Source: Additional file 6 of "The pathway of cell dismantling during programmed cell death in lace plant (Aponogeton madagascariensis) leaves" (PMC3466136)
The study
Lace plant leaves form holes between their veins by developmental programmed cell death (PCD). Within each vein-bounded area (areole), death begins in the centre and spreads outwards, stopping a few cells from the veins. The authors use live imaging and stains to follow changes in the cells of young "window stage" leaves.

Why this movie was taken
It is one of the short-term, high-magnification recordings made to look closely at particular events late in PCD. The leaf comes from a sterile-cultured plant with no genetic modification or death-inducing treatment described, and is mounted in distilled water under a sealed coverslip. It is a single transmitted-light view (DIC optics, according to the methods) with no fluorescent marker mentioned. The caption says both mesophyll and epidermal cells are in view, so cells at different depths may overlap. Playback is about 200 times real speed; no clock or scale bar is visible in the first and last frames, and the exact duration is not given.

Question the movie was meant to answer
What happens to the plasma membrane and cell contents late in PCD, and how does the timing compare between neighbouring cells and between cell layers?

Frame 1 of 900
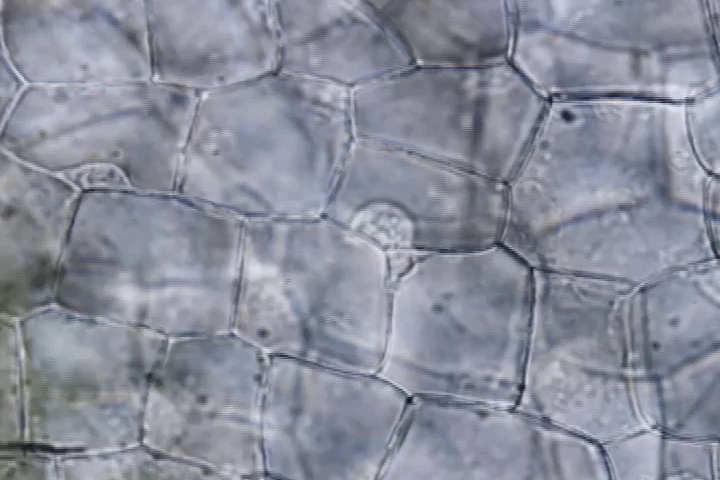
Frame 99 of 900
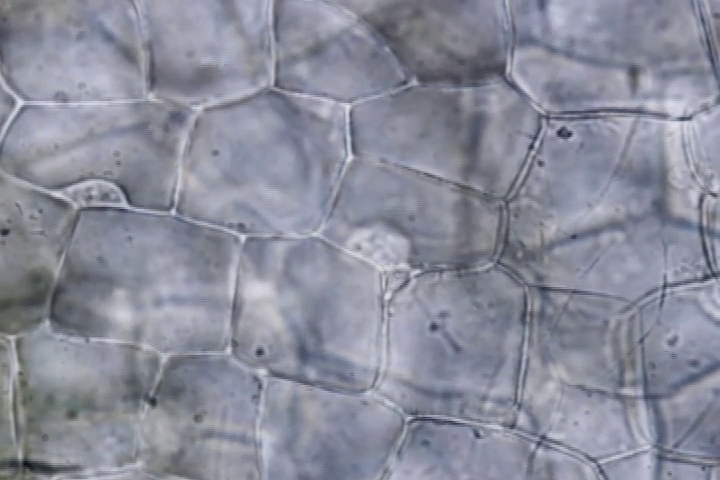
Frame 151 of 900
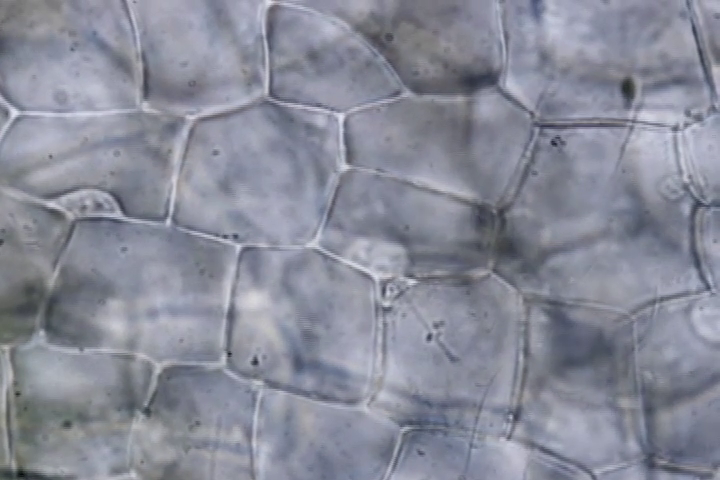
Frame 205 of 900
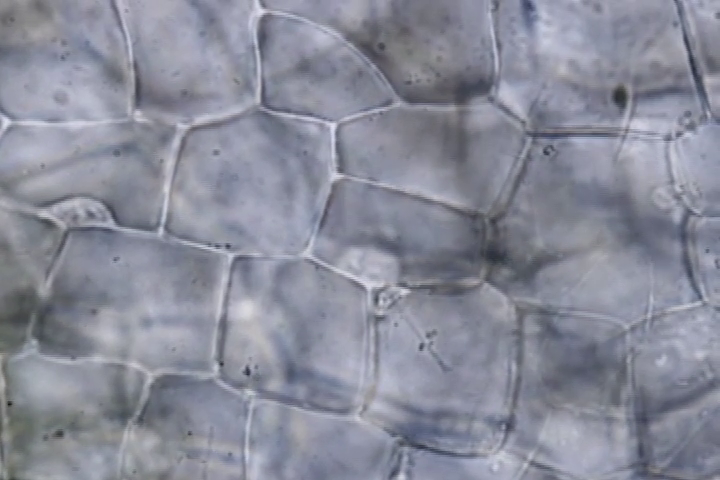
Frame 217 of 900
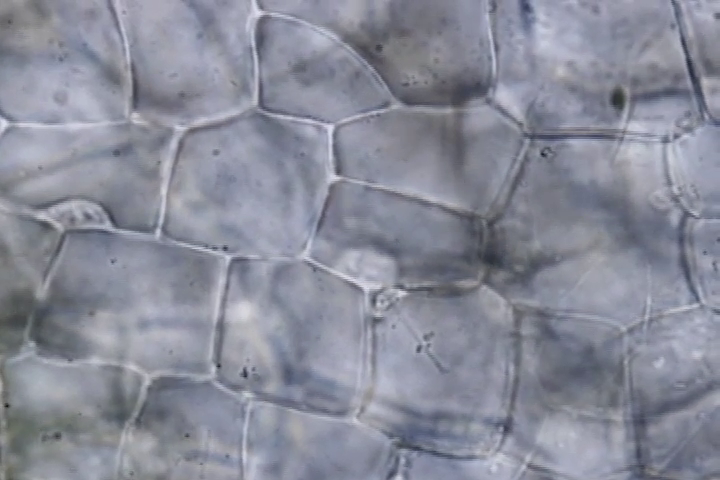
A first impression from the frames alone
Epidermal failures form a noisy front moving toward the greener side, not just a random cell-by-cell order. Seen in frames, using wall relaxation as the pressure gauge: the large and small cells have probably failed at the start. Their near neighbours follow at about 167-181, the cell below the central one at about 305, the central cell at 449-455, the two above it at 515-537, the crumpled cell at 557-561, the rounded and curved cells at 601-611, and the outermost large cells at 699 and 794-832. Clear survivors lie toward the green-tinged side. Exceptions are the far-edge cells, failing at about 571 and 873 on the side that failed first. The background says death spreads from areole centre to vein. The link between green cast and vein direction is inference. The pattern suggests a positional gradient plus a variable threshold for each cell.

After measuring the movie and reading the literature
Leaf-hole cell death sweeps across the sheet
In a lace plant leaf making a hole, surface cells collapse in a rough, patchy sweep beginning beside cells that had apparently already failed, while the greenest corner stays alive, as expected from the centre-outward death gradient that the paper already describes.

What went against the claim comes first. Among the 14 surface cells seen to collapse, greenness does not order the deaths: 44 of 91 cell pairs agree, no better than chance (tau -0.05). The plain leftward trend in those 14 is also not significant (p=0.10). The vein map that the claim needs does not exist for this leaf, and scoring was not blind.

What holds is narrower. After correcting drift and marking five seams, collapse times match the first reader closely: lower-right neighbours near 172, below-centre near 303, centre near 455, the two above near 516 and 536, crumpled near 557, rounded and curved near 605, and the upper-left cells from 690 to 830. The reader missed a top-right cell near 300. With the right-edge cells near 571 and 876, that makes three late deaths on the early side.

The order is spatially structured. In all 20 scored cells, later failure goes with leftward position (tau 0.53, p below 0.001; 143 of 183 pairs), but this count includes two cells assumed dead at the start and four survivors. Neighbours fail close together even among the 14 seen (162 against 248 frames, p=0.007). All 14 touch a cell already failed, against 11.8 expected by shuffling (p=0.007). The best direction is left and slightly up, about 60 degrees off the green axis. The greenest corner survives, so green marks who is spared, not the order of the dying.

Deeper, blurred changes also move leftward in bursts. Six of 14 surface failures follow such a change within 10 to 45 frames, more than shuffled times give (2.5), but eight do not, and that window was chosen afterwards.

The likeliest explanation is the gradient the paper describes: death begins in the cleared centre and stops before the veins. Figures 1, 2, 3, 6 and 7 and Additional file 1 show it, and all eight figures were checked. The movie caption itself notes that mesophyll collapses first and speaks of synchronicity. PMC4302576 describes the same gradient. What remains new is a timetable: collapses spread over some 700 frames, so synchrony does not describe the whole surface sheet.

Cause is untested. Spread from neighbours, priming from below and a preset gradient would all cluster deaths, and 'variable thresholds' is only a name for the scatter here. One of three opened movies shows the same sparing of green tissue, by eye; the others could not test it. The finding is real in part, mostly expected, and of low to modest interest.

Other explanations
1) Random cell order: against it, neighbour clustering (p=0.007 in the 14 seen; p<0.001 in 20) and contact 14 of 14 (p=0.007). For it, the straight-axis tests fail in the seen subset. 5%.
2) Local spread from failed neighbours, or from mesophyll beneath, without a preset gradient. FOR: contact 14 of 14; distance from the first pair beats the straight axis; 6 of 14 follow a lower-layer change within 10-45 frames. AGAINST: 8 of 14 do not; right-edge cell survives to about 876 though neighbours failed hundreds of frames earlier. A gradient also makes clusters, so this movie cannot separate them. 17%, possibly together with the gradient.
3) Mounting or illumination stress entering from one side: no test possible here. 3%.
4) Focus or splice artefact: wall jumps are confined to single cells and lie off the seams, except the central cell (about 455, near the 442 seam), which shows lasting wall displacement. Under 1%.

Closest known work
Nearest, opened: PMC3466136 (source): same gradient and movie; it lacks the per-cell timetable. PMC4302576 (opened in passages): same areole gradient, with a 30 min movie caption; no cell-by-cell order in the passages read. PMC7615778 (opened in passages): Arabidopsis root cap, order of events within cells, not a tissue front. PMC3118178, PMC3590192, PMC9934333: abstracts only, restate centre-outward death or the pigment gradient. Left as new: a timetable of 14 collapses, their contact with already failed cells, and three late exceptions.

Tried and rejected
Checks failed (memory, keyword); replaced by own phase correlation. Box texture and correlation mixed layers and drift, so not used for timing. Green axis as predictor of order among dying cells rejected (44 of 91 pairs). A general mesophyll-to-epidermis lag rejected (6 of 14 only). The higher tau (0.74) from dropping the two right-edge exceptions is not used as evidence, because the exceptions were removed after seeing them. Scoring was not blind.

